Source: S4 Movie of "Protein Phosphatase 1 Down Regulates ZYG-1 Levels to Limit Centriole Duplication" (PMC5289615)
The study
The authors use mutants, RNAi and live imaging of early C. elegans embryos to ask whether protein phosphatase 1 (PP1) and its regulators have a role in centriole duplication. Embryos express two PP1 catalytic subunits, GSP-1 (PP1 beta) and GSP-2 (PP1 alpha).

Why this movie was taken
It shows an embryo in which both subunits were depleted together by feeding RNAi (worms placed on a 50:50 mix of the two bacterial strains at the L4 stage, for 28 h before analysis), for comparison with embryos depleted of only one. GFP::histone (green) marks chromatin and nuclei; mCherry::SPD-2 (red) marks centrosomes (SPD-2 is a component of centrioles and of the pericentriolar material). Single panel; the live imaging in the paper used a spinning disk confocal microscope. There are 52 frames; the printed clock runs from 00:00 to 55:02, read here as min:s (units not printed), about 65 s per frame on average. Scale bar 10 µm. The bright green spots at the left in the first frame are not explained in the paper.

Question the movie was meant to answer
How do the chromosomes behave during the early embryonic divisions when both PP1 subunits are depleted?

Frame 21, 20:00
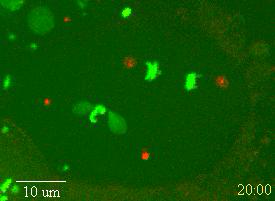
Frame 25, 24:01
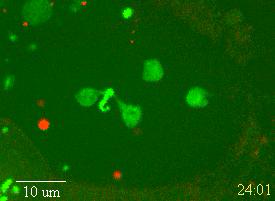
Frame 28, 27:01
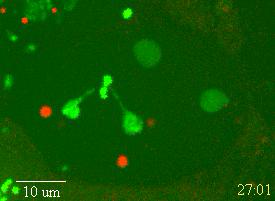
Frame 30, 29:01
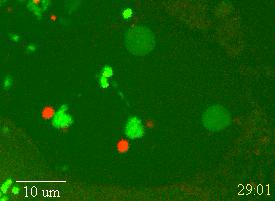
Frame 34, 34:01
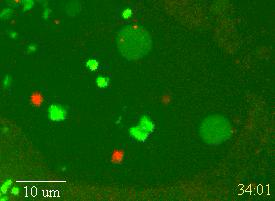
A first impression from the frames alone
Centrosomes of the bridged AB daughters mature minutes before their nuclei enter mitosis. Seen: at 20:00–23:01 the AB daughters' bright SPD-2 foci already reach about 2 µm, while their nuclei are pale and diffuse. The nuclei reach probable prometaphase only near 29:01, some 6–8 min later. EMS and P2, born without a visible bridge, keep tiny foci through interphase and still have small ones (about 1.5 µm or less) in prophase at 36:01–42:02. AB itself had smaller foci 2–3 min before its own nucleus changed. Inference: the centrosome cycle may run on while nuclear entry into mitosis is held back, for example by unfinished replication or DNA damage in the bridge, or reduced PP1 may release SPD-2 recruitment early. The notes describe re-brightening but not this mismatch. AB-side cells normally have faster cycles and larger centrosomes, so part of the difference could be normal.

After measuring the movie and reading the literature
Centrosomes grow early in bridged worm embryo cells
In one worm embryo with little PP1, one bright centrosome in each of two sister cells joined by a chromatin bridge grew to near full size about four minutes before the chromosomes visibly began to condense, but a single embryo with no bridged control cannot show why.

What is missing comes first. There is no wild-type SPD-2/histone movie, no second bridged embryo, no envelope marker and no checkpoint-deficient embryo, so no cause can be tested here.

Seen: in the two AB daughters joined by a chromatin bridge, the brighter SPD-2 focus reaches half its peak at 19.8 min (ABp) and 20.7 min (ABa) and is near full size by 22-23 min, while the nuclei still look smooth. Chromatin brightens from 23-24 min, is grainy or ring-like at 24-26 min, and compact at 27-28 min. The lead over condensation is about 4 min in 2 of 2 bridged cells, ABa's by viewing only. The first reader's 6-8 min counted to a later, poorly defined stage. Only 2 of 4 foci show it; the partners stay faint, perhaps from depth.

None of 8 unbridged cells followed to condensation shows so long a lead. P1, EMS, P2 and the three AB-lineage cells of S5, another double-depleted embryo, show about none. AB in an sds-22 embryo leads by about 1.6 min. AB in this embryo leads by 1 to 3.5 min: its texture climbs slowly from the first minutes, so an earlier, firmer figure was withdrawn. The count therefore does not speak against the bridge. But both bridged cells are sisters in one embryo, so bridge, lineage and embryo are confounded.

One comparison bears on the direction of the mismatch. From AB's anaphase, condensation takes about 14-15 min in both double-depleted embryos, but half-peak SPD-2 takes about 10 min here and 16 min in S5. So the centrosomes seem early rather than the nuclei late. That is one embryo against one, and is an inference. It makes a checkpoint delay less likely, without excluding it. Separation of the bright centrosome from the tethered nucleus, 8-12 µm in ABp, is another candidate.

Early SPD-2 recruitment in this embryo's AB daughters is my first choice at about 35%. PLK-1 enrichment in AB and raised SPD-2 in szy-2 make it plausible. S5, under the same RNAi, speaks against a reliable effect of PP1 loss; Fig 3A shows that double-RNAi embryos vary widely in phospho-H3, but the knockdown in these two embryos is unknown.

Neither the passages read nor Figs 3, 4, 5 and S7 report this timing. Searches of open titles and abstracts found no equal. The score is low: a real mismatch in two cells, cause unknown.

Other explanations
(a) Nuclear entry held back by unfinished replication or DNA damage in the bridge while the centrosome cycle runs on: about 15%. For: 2 of 2 bridged, 0 of 8 unbridged; PMC4521082 reports bridges together with delayed breakdown. Against: condensation and next anaphase are no later than in S5 (one embryo each). Not tested: atl-1/chk-1 removal.
(b) Centrosomes separated from tethered nuclei, so local signals reach chromatin late: about 18%. For: 8-12 µm gap in ABp, closing as chromatin compacts. Against: nuclei not late relative to S5. AB's foci lie on its nucleus, with a lead of only 1-3.5 min, so AB is weak evidence here.
(c) Measurement: depth, saturated foci, choosing the brightest focus, and texture hidden in small stretched nuclei: about 22%. For: partner foci faint in 2 of 2 cells; SPD-2 is clipped. Against: the two daughters agree to about 1 min, and ABp texture is at its floor while its edges are sharp.
(d) Ordinary AB versus P-lineage difference: about 10%. For: S6 AB half-peak is about 4.5 min before breakdown against about 2 min in P1 (by eye); S7 cells 3-3.5 min. Against: S5 AB-lineage cells 0 of 3. No wild type to settle it.

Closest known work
Nearest opened: PMC5289615 (source): lowered PP1 activity in szy-2 raises SPD-2 at centrosomes. Same direction; what is left as new is only the timing, SPD-2 growth minutes before condensation in two bridged AB daughters of one double-depleted embryo.
PMC7859328 (opened, passages): review; PLK-1 enriched in AB promotes its mitotic entry and delays centrosome separation. Supports a lineage bias; does not describe this mismatch in the passages returned.
PMC4521082 (opened, passages): replication faults give bridges, poor condensation and in some depletions delayed envelope breakdown; no centrosome timing in the passages returned.
PMC5829501 (opened, passages): PP2A-SUR-6 disassembles PCM at mitotic exit; another phosphatase and phase.
PMC10488725 and PMC4215990 (abstracts only): raised PLK-1 in spd-3 mutants; centrosome/cell-cycle uncoupling in the intestine.
Searches 25-27, 33-35, 39 found no equal report, within titles and abstracts of open papers.

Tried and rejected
Automatic nuclear segmentation merged the AB daughters with the bridge and C-shaped body; fixed hand-set discs used instead. ABa texture at 21-23 min (off-target disc), S5 ABa after 25 min and S6 P1 at 17-18 min (spike, probably JPEG blocks) rejected. First claim of a firm 3-4 min lead in AB withdrawn after re-measuring with foci masked. S7 texture rejected for condensation onset because the histone display is saturated (nuclear mean about 170 with texture 0.02-0.03). S2 (no clock, monopolar) and S8 (crowded) gave no usable comparison. Positive check: texture rises several-fold at visible condensation in P1, EMS, P2, S5 AB daughters and S5 P1.

